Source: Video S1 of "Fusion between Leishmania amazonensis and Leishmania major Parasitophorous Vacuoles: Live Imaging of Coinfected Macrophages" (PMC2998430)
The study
The authors infect cultured mouse bone marrow-derived macrophages with two Leishmania species, which normally live in different kinds of parasitophorous vacuoles (PVs): large and shared by many parasites for L. amazonensis, small and tight for L. major. They film how the two kinds of vacuole behave in the same living cell.

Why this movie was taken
Macrophages were infected with non-fluorescent wild-type L. amazonensis amastigotes for 48 h, then superinfected with L. major amastigotes expressing DsRed2 (red). Lysotracker (green) marks acidic compartments and is used to identify PVs; the large green vacuole is the L. amazonensis PV. Two sequences, labelled A and B, appear one after the other. A: phase contrast merged with fluorescence, scale bar 20 µm, clock starting 3 days after L. major addition. B: 3D reconstruction from confocal focal stacks (fluorescence only), shown rotated to different angles, scale bar 5 µm. Printed clocks give time since L. major addition and differ between A and B. The caption does not explain the white arrowhead in B.

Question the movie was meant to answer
Where are the L. major amastigotes relative to the large L. amazonensis vacuole, and does this arrangement change over time?

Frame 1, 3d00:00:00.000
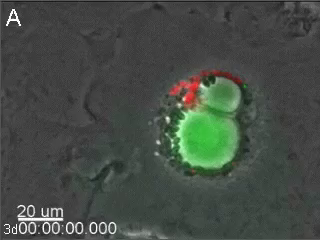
A single macrophage is hosting two Leishmania species, each living in the kind of compartment it normally shapes. Amastigotes live in parasitophorous vacuoles, which acquire lysosomal membrane and stay acidic. Lysotracker, a weak base trapped at low pH, therefore marks them. L. amazonensis enlarges its vacuole by fusion with other host compartments and shares it among many parasites, usually attached to the membrane. L. major keeps a tight vacuole that tends to split as the parasite divides. Placing both in one cell asks whether L. major enters the large vacuole or stays apart, despite a shared host membrane-traffic system.

Three days after L. major was added, acidic vacuole space fills most of the host cell, in a lobe roughly 25 µm wide and a smaller, dimmer one. A boundary separates them, though they could still be connected outside this focal plane. Unlabelled oval bodies indent the larger lobe's margin and are probably L. amazonensis amastigotes seated against its membrane. The DsRed2 L. major cluster in the cytoplasm beside the junction and curve around the smaller lobe's outer edge, with none evident in either lumen. They appear to be outside, but this view cannot exclude parasites pressed against the vacuole from within.

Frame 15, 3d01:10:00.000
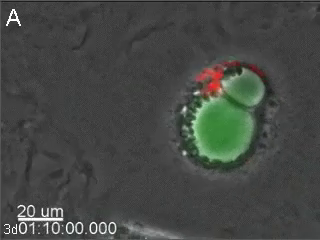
Over 70 minutes, the two parasite populations keep their separate places. The DsRed2 L. major stay packed beside the junction and along the smaller lobe's outer edge, and none visibly enters either acidic lumen. The macrophage shifts by roughly 10 µm and the two-lobed vacuole tilts, but the L. major cluster turns with it, as if held in the surrounding cytoplasm. Neither lobe clearly enlarges, and the boundary between them persists, so no fusion is evident.

The unlabelled bodies, probably L. amazonensis, still scallop the larger lobe's margin. Similar bodies indent the smaller lobe, suggesting that it is also an L. amazonensis vacuole.

Lysotracker fades mostly in the larger lobe. Surrounding haze also falls, so bleaching or dye loss is more likely than alkalinization, though a pH rise cannot be excluded. Stable position favours separate vacuoles, but parasites attached to the inner membrane could also remain in place.

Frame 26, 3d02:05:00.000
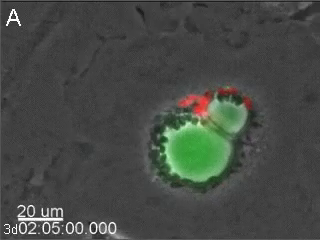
The two species still occupy separate places after another 55 minutes, and the smaller lobe now shows their layering. Unlabelled bodies, probably L. amazonensis, form a clearer row along its outer margin, while the DsRed2 L. major lie beyond that row, toward the macrophage surface. That order favours L. major in their own tight vacuoles, squeezed into the thin cytoplasm, although overlap in depth remains possible. Their arc separates into clumps, probably as crowded parasites and vacuoles shift or tilt; no division or entry is visible.

The lobes stay unfused. The partition between them now looks like a pale strip with dark edges, as expected for two membranes with cytoplasm between, which weakens the idea of one constricted vacuole. L. amazonensis still scallop the larger lobe without a clear net gain in its size.

Lysotracker in the larger lobe holds and even brightens slightly, so the vacuole stays acidic. The earlier dimming was therefore not steady bleaching and may reflect focus or dye redistribution.

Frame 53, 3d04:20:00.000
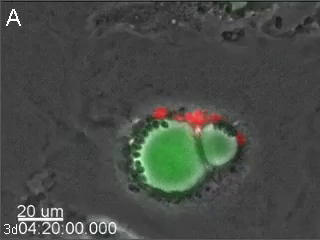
The macrophage keeps the two species apart for another 2 h 15 min while it moves about 11 µm, mostly in the second half. The paired vacuoles swing by roughly 40° until nearly side by side, yet their partition stays intact and neither clearly grows. Close contact between two acidic compartments is thus not leading to fusion here, perhaps because the cytoplasm between them limits membrane docking.

The DsRed2 L. major rearrange along the outside. One clump ends up separated from the junction group, over the larger lobe's outer margin and beyond its row of L. amazonensis-like bodies. Another stays at the smaller lobe's far flank, and the densest group fills the wedge between lobes. Small separate vacuoles being carried through thin cytoplasm would explain this; division is not resolved.

The unlabelled ovals now stand out singly along the larger lobe's rim, while the membrane facing the partition looks largely bare. Lysotracker persists in both lumens, so both remain acidic.

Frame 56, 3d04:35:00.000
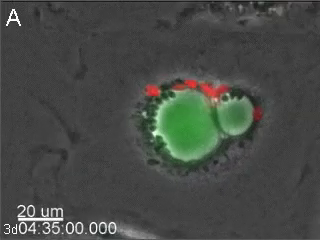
The L. major vacuoles redistribute within the thin cytoplasm while the large vacuoles keep their identity. Within 15 minutes the compact DsRed2 group at the junction stretches into a chain: one clump lies along the larger lobe's outer margin, while the rest stay wedged above the partition. The clumps on the two far flanks hold their places. The junction group loosens while the paired lobes barely rotate, so this is local rearrangement, favouring several small vacuoles that can slip past one another. Flattening of the cytoplasm or a change in focus could contribute; division is not resolved.

The cell's position shifts about 15 µm, faster than before, although some of this may be field drift. The larger lobe becomes less round, probably as a pliable vacuole deformed by the moving cell. An unlabelled body, probably L. amazonensis, now protrudes distinctly into the smaller lumen beside the junction, close to L. major but on the other side of the vacuole margin. The partition and Lysotracker signal persist, with no visible fusion or entry.

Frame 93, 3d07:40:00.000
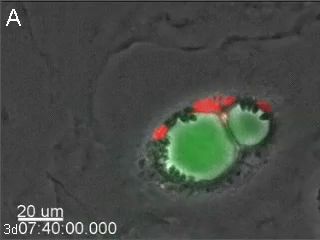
The macrophage keeps L. major outside both large vacuoles for another three hours, while parasites on either side of the vacuole membrane change position. The stretched DsRed2 chain regathers at the junction within the first hour. It partly opens into clumps midway, then packs tightly again, so these L. major vacuoles crowd and part reversibly. That fits small compartments held loosely in thin cytoplasm rather than fusing; weak DsRed2 signal reaches only into the wedge above the partition.

In the smaller vacuole, the row of L. amazonensis-like bodies shifts along the rim from near the junction to the far side, then partly back. The flank L. major clump stays beyond that row. The vacuole may be rolling, or its parasites sliding while attached to its membrane; changing focus could exaggerate this.

The lobes turn about 15° together, and their partition and Lysotracker signal persist. The smaller lobe ends slightly wider, but its shape fluctuates, so sustained growth is not established.

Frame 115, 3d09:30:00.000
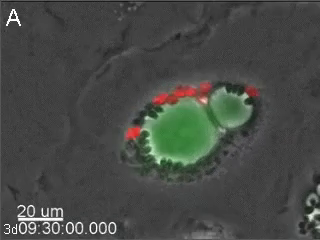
The macrophage's thin cytoplasm spreads the crowded L. major vacuoles around the larger vacuole without letting them in. The DsRed2 mass at the junction first loosens into clumps, then lengthens mostly in the last 20 minutes into a nearly single-file chain along the outer margin. One end stays wedged above the partition. Beads this distinct fit small vacuoles holding one or a few amastigotes each.

Over those same minutes, the L. amazonensis-like bodies inside the rim and the far-flank L. major outside it both shift roughly 20° away from the junction, while the angle between the two lobes barely changes. Material on both sides of the membrane therefore moves together, probably because the vacuole rolls or its surrounding cytoplasm drags it. Tilt could contribute.

The roughly 10 µm displacement also falls late, and a neighbouring infected cell shifts similarly, so much of it may be field drift. The partition and Lysotracker signal persist, with no visible fusion.

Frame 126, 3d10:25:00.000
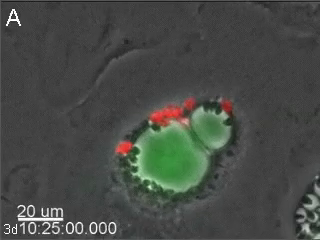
The macrophage lets its spread-out L. major vacuoles crowd together again without admitting any to the large vacuoles. The DsRed2 chain stays extended until about 10:00. By 10:10 it has drawn up from single file into a stack two layers deep above the partition, and the isolated group on the larger vacuole comes roughly 20° back toward the junction as well. Stretching and regathering have now recurred, favouring mobile small vacuoles pushed about by host cytoplasm. The stack could also be tilt bringing overlying vacuoles into view.

The lobe axis turns about 12°, but the lobes' centres stay 23–25 µm apart and the partition runs unbroken, so the two large vacuoles show no step toward fusion. The far-flank L. major clump turns with the smaller vacuole and keeps its recent place on that rim. Its earlier shift away from the junction is therefore held for now, as expected if this clump is dragged with the vacuole or its surrounding cytoplasm. L. amazonensis-like bodies still scallop the rim, and Lysotracker persists in both lumens.

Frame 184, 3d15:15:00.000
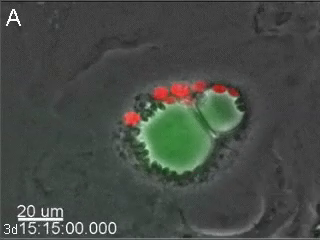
The macrophage moves L. major and the smaller vacuole's own parasites past each other, which is good evidence that the two species are not held on the same membrane surface. Over about three hours, the far-flank DsRed2 clump travels along the outside of the smaller vacuole until it nearly joins the junction group. The L. amazonensis-like bodies, meanwhile, shift the opposite way, so their order along the rim reverses. Rolling of the whole vacuole cannot explain opposite movements, which weakens my earlier idea that both sides are simply carried together. L. major's small vacuoles probably move through host cytoplasm, while L. amazonensis slide, or are rotated, with their own membrane.

In the last 50 minutes, L. major spread back as two bodies along the smaller vacuole's rim. They now abut its edge without an intervening row, so inner attachment is harder to exclude here, but none lies free in the lumen. Overlapping parasites coming apart could give two bodies; division is not resolved. The partition and Lysotracker signal persist, so fusion remains absent.

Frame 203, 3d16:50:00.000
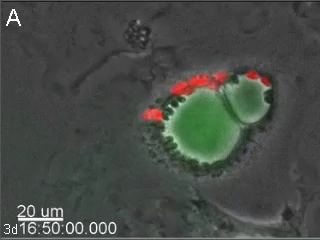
The macrophage holds its two large vacuoles apart for another 95 minutes, while the L. major around them separate into three groups. DsRed2 clumps above the partition loosen slightly, then close ranks along the larger vacuole. The pair on the smaller vacuole moves along its far rim, so the clear gap to the junction group widens from about 4 to 10 µm. Most of this is complete by 16:25, and an unlabelled body, probably L. amazonensis, then appears in the gap.

These two L. major now sit at nearly the same level as L. amazonensis-like bodies on either side. Tight vacuoles pressed flat against the large one would look like this, but so would parasites attached inside it, and this view cannot decide. None lies free in the lumen.

The isolated L. major body outside the larger vacuole changes from round to elongated and lobed. Two overlapping parasites turning sideways could explain it; division is possible but unresolved. The partition and Lysotracker signal persist, and the roughly 13 µm displacement leaves the vacuoles' arrangement intact.

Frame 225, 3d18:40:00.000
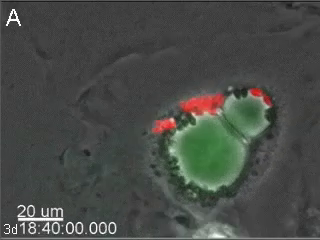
The macrophage again lets its L. major vacuoles spread and regather without admitting them to either large lumen. Over the first hour, the DsRed2 mass above the partition draws out along the larger vacuole until its leading clump nears the isolated group. It then shortens into a compact bundle, mostly after 18:05, while unlabelled bodies, probably L. amazonensis, fill the reopened gap and bulge inward. Tight vacuoles pushed back and forth through cytoplasm fit this better than parasites advancing steadily.

The isolated L. major group becomes compact, then elongated and lobed again. This reversal makes tilting or regrouping likelier than division for its earlier change. The pair on the smaller vacuole slides away along the rim and partly returns, still too close to the membrane to place inside or outside.

The paired vacuoles turn about 15°, mostly in the last 35 minutes, and their partition straightens but persists. With Lysotracker retained and no clear growth, both remain separate acidic compartments.

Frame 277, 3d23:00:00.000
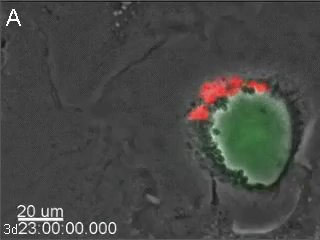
The macrophage fuses its two large acidic vacuoles into one within about 10 minutes, while the L. major remain excluded. The partition is a sharp double line at 21:35, a blurred and broken band at 21:40, and only a faint dim streak at 21:45; by 21:50 both it and the notch between the lobes have gone. A connection that widens this fast, with the outline relaxing, is full membrane fusion rather than a focus change. The former smaller end is at first faintly dimmer. The shape then passes from a pear to a broad oval as contents mix and membrane tension rounds the vacuole. In macrophages holding L. amazonensis alone, fused vacuoles likewise pass through an intermediate shape before rounding (PMC3279510). Sectional area is within about 10% of the two lobes combined, so this is merging rather than swelling.

Beforehand, the DsRed2 mass above the partition splits into separate clumps, one wedged in the cleft; the groups then crowd together at one pole as the notch closes. Unlabelled bodies, probably L. amazonensis, come to lie between part of the former far-rim pair and the lumen, favouring an outside position. L. major's vacuoles thus stay separate even as two probable L. amazonensis vacuoles merge, suggesting selective fusion, although parasites pressed against the membrane remain hard to place.

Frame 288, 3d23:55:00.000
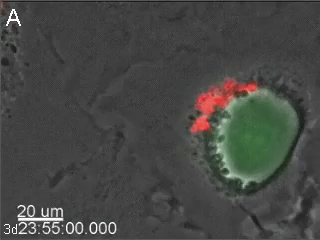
The macrophage keeps one large acidic vacuole after the fusion, and no partition re-forms over 55 minutes, which makes a focus artefact even less likely. The merged vacuole is not yet a stable sphere. It rounds within 10 minutes, lengthens toward the lower pole by 23:35, then shortens with one parasite-poor side flattened. A compliant membrane deformed by the host cell, perhaps with neighbouring cells pressing, would do this. Its area shows no clear net gain, and Lysotracker fills it fairly evenly.

Unlabelled bodies, probably L. amazonensis, stud one side singly while the opposite rim stays smooth, so fusion has not spread them evenly over the shared membrane. The DsRed2 L. major close into a nearly continuous arc outside part of that row, and none enters the lumen. Arc and row both turn roughly 10–15° in the same direction, so here vacuole and surrounding cytoplasm probably move as one, unlike the earlier opposed sliding. Parasites overlapping the rim in depth still cannot be placed.

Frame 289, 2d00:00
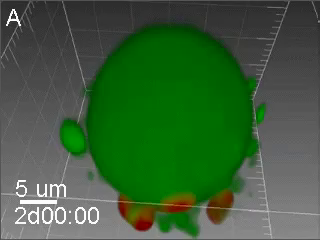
This is a new recording, probably of another macrophage, viewed in 3D two days after L. major was added (although the panel still reads A), so nothing here continues from the fusion. The host again holds one dominant acidic vacuole, roughly 23 µm across by Lysotracker, with DsRed2 L. major clustered at one pole. Separation was therefore probably present in another cell a day earlier than the first sequence began.

At least two L. major bodies, each about 4–5 µm long, project beyond the large vacuole's outline and carry Lysotracker mixed with DsRed2. Because that dye lies outside the big lumen, they probably sit in tight acidic vacuoles of their own, though axial blur could mix the signals. A third body overlaps the vacuole's edge and needs another angle.

Small parasite-free acidic bodies nearby are probably lysosomes or late endosomes, possible membrane sources for either vacuole. Unlabelled L. amazonensis cannot be seen without phase contrast.

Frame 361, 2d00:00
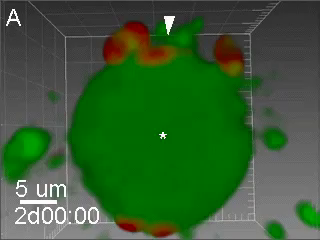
No biological time passes here: the clock stays at 2d00:00 and only the viewpoint turns, so these are new views of one arrangement. The macrophage holds L. major around its large acidic vacuole rather than in it. The two outer DsRed2 groups still project beyond its outline after the turn, which favours separate vacuoles. The third body, which overlapped the edge before, passes over the top to the far face and out of sight. A different DsRed2 body, hidden until now beside the two-lobed outer group, comes into profile at the margin, partly sunk into it. A tight vacuole pressed inward and a parasite attached inside both remain possible for this one.

Two more DsRed2 bodies appear at the opposite margin, so my earlier "one pole" reading was incomplete.

One outer group resolves into two DsRed2 lobes with Lysotracker between them. In macrophages holding L. major alone, such a seam marks paired amastigotes sharing one tight vacuole, or acidic vesicles docked there (PMC3279510), although blur could mix the signals here. Shallow notches in the large vacuole's sides may be imprints of unlabelled L. amazonensis. The asterisk probably marks the large vacuole; the arrowhead points toward the sunken body and adjoining small acidic compartments.

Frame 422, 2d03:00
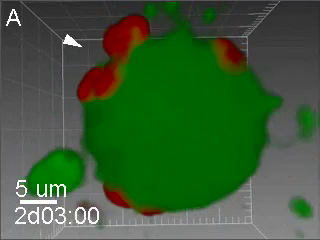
The macrophage carries one L. major group about 12 µm around the large acidic vacuole in three hours, nearly all of it after 01:30, without letting it in. The arrowhead follows this group, which starts as the body sunk in the margin. It shows two DsRed2 bodies from about 00:30, probably because the one on the far face comes into view. The group passes beneath the two-lobed outer group, which barely moves, and emerges beyond it, while the pair at the opposite pole shifts about 4 µm the other way around the vacuole. Rolling of the vacuole cannot explain both, so, if these crowded bodies keep their identities, tight vacuoles probably move through host cytoplasm, perhaps by motor transport. The travelling group ends as two adjoining bodies partly projecting beyond the large vacuole's outline, which favours an outside position and needs no division.

Lysotracker over the outer L. major fades to thin seams, so the earlier mixing is weaker evidence for acidic tight vacuoles. A bright acidic compartment on the flank touches the large vacuole repeatedly between 01:00 and 02:30, then stands clear again, no dimmer. That fits transient docking, or overlap in depth, rather than full fusion, and the large vacuole does not grow.

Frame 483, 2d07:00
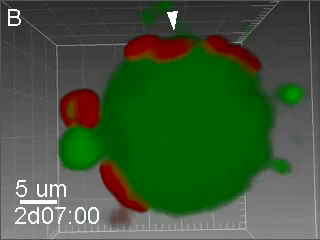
The macrophage separates one L. major pair from its neighbours and leaves it standing clear of the large acidic vacuole, the clearest evidence here for a separate compartment. All the arrowed groups crowd together by 03:30. The flattened group then travels back over the top by about 10 µm between 03:45 and 04:30, reversing its earlier course, and joins the far-flank L. major in a row along the margin. The two-lobed outer group goes the opposite way. Between 04:15 and 05:00 a pair slides about 6 µm around the vacuole, staying about 15 µm from its centre, and a narrow gap opens on its inner side. This pair is most probably the outer group, because both contain two lobes with a Lysotracker seam, although the groups touched first.

Lysotracker stays wedged between the two bodies across that gap for over two hours, so spill from the large lumen is unlikely. A tight vacuole shared by two amastigotes, as seen in macrophages holding L. major alone (PMC3279510), would explain it.

Under the arrowhead, other L. major stay flattened along the vacuole margin, with mixed signal on their inner edge. They are probably pressed against it from outside, but inner attachment remains possible.

In the last 45 minutes the pair comes about 2 µm closer, and a bright acidic compartment touches both it and the large vacuole. This could be docking or early fusion, but it stays brighter than the large lumen, so mixing is not evident and depth overlap is possible.

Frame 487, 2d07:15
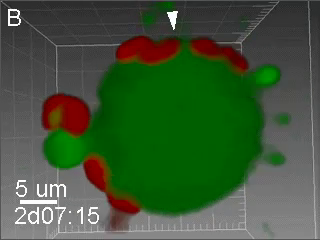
The macrophage keeps L. major arranged around the large acidic vacuole while local movements reshape the groups at its margin. In 15 minutes the flattened DsRed2 band beside the bright acidic compartment separates again into the two bodies, each about 4 µm long and joined by a narrow waist, that were already distinct there before 07:00. These are two neighbouring amastigotes overlapping and easing apart, not a new division. Mixed signal still lines their inner edges, so tight vacuoles pressed from outside remain likely but unproven.

The detached L. major pair moves 1–2 µm back out from the vacuole and keeps Lysotracker between its bodies. The bright compartment still touches both this pair and the large vacuole without losing brightness, arguing against extensive mixing so far, although a narrow connection could exist.

On the opposite flank, another small acidic compartment moves about 3 µm relative to the vacuole and reaches its margin beside L. major. One also touched this margin at 06:30 and was clear of it by 06:45, so the contact is probably transient docking by endosomes or lysosomes, or overlap in depth; the large vacuole does not grow.

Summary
The macrophage hosts both Leishmania species in acidic compartments that keep separate identities. L. amazonensis, probably the unlabelled bodies, stud the margins of large Lysotracker-filled vacuoles. L. major (DsRed2) crowd around the outside, probably in small, tight vacuoles squeezed into thin cytoplasm.

In sequence A, two large vacuoles stay in contact but unfused from 3d00:00 to 3d21:35, while L. major clumps repeatedly spread and regather (4:35, 7:40, 9:30, 10:25, 18:40). The partition then dissolves within about 10 minutes (21:40–21:50). The large vacuoles merge without clear growth in total area and have not re-divided by 23:55; none of the L. major visibly enters. DsRed2-positive area roughly doubles over the 24 hours at similar peak brightness. This fits growth or multiplication, as in macrophages holding L. major alone, where numbers double in a day (PMC3279510), but flattening into focus could contribute and no single division is resolved.

Sequence B, probably a different macrophage, starts at 2d00:00, a day earlier in infection. L. major already surround a single large vacuole about 23 µm across. One group travels about 12 µm around it by 03:00 and returns by 04:30. Meanwhile an outer pair slides the other way and by 05:00 stands clear of the margin. At 07:15 other L. major still lie flattened against the vacuole.

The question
The movie answers this partly. L. major lie around the large L. amazonensis vacuole, and none is seen free in its lumen. Their positions change often, but exclusion persists through the last frames of both sequences, even after the large vacuoles fuse (A, 21:40–23:55).

The strongest evidence for an outside location is L. major lying beyond the L. amazonensis row (A, 2:05 and 4:35), and the rotated views and detached pair in B (2d00:00, 05:00–07:15). The weakest case is the two L. major flush with the smaller vacuole's rim (A, 15:15–21:35), which sit in line between L. amazonensis-like bodies. These, and the flattened bodies in B, could be pressed from outside or attached within, because no vacuole membrane is labelled. Two cells cannot show how general this is.

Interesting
1. Two large vacuoles fuse after more than 21 hours of contact, while nearby L. major vacuoles do not. Vacuoles may carry different fusion machinery, or L. major amastigotes may block fusion. The block may depend on parasite stage, because a companion movie of this study shows a vacuole holding an L. major promastigote fusing with a large one. I am confident of the merger but unsure about selectivity, since this is one event. Testing: label vacuole membranes, compare Rab and SNARE proteins, and count fusions per contact for each stage.

2. L. major groups move back and forth, sometimes opposite to neighbouring parasites (A, by 15:15; B, 01:30–04:30). Motors may carry their vacuoles, or cytoplasmic flow may push them. The movement is clear, its cause is not. Testing: track vacuoles while depolymerizing microtubules or inhibiting dynein or myosin.

3. The detached L. major pair in B keeps Lysotracker between its bodies for over two hours. In macrophages holding L. major alone, such a seam appears when two amastigotes share a tight vacuole before it splits (PMC3279510). I am moderately sure the seam belongs to the pair; a shared vacuole is a guess, and docked acidic vesicles could look the same. Testing: follow a vacuole membrane marker with DsRed2 until the pair separates.

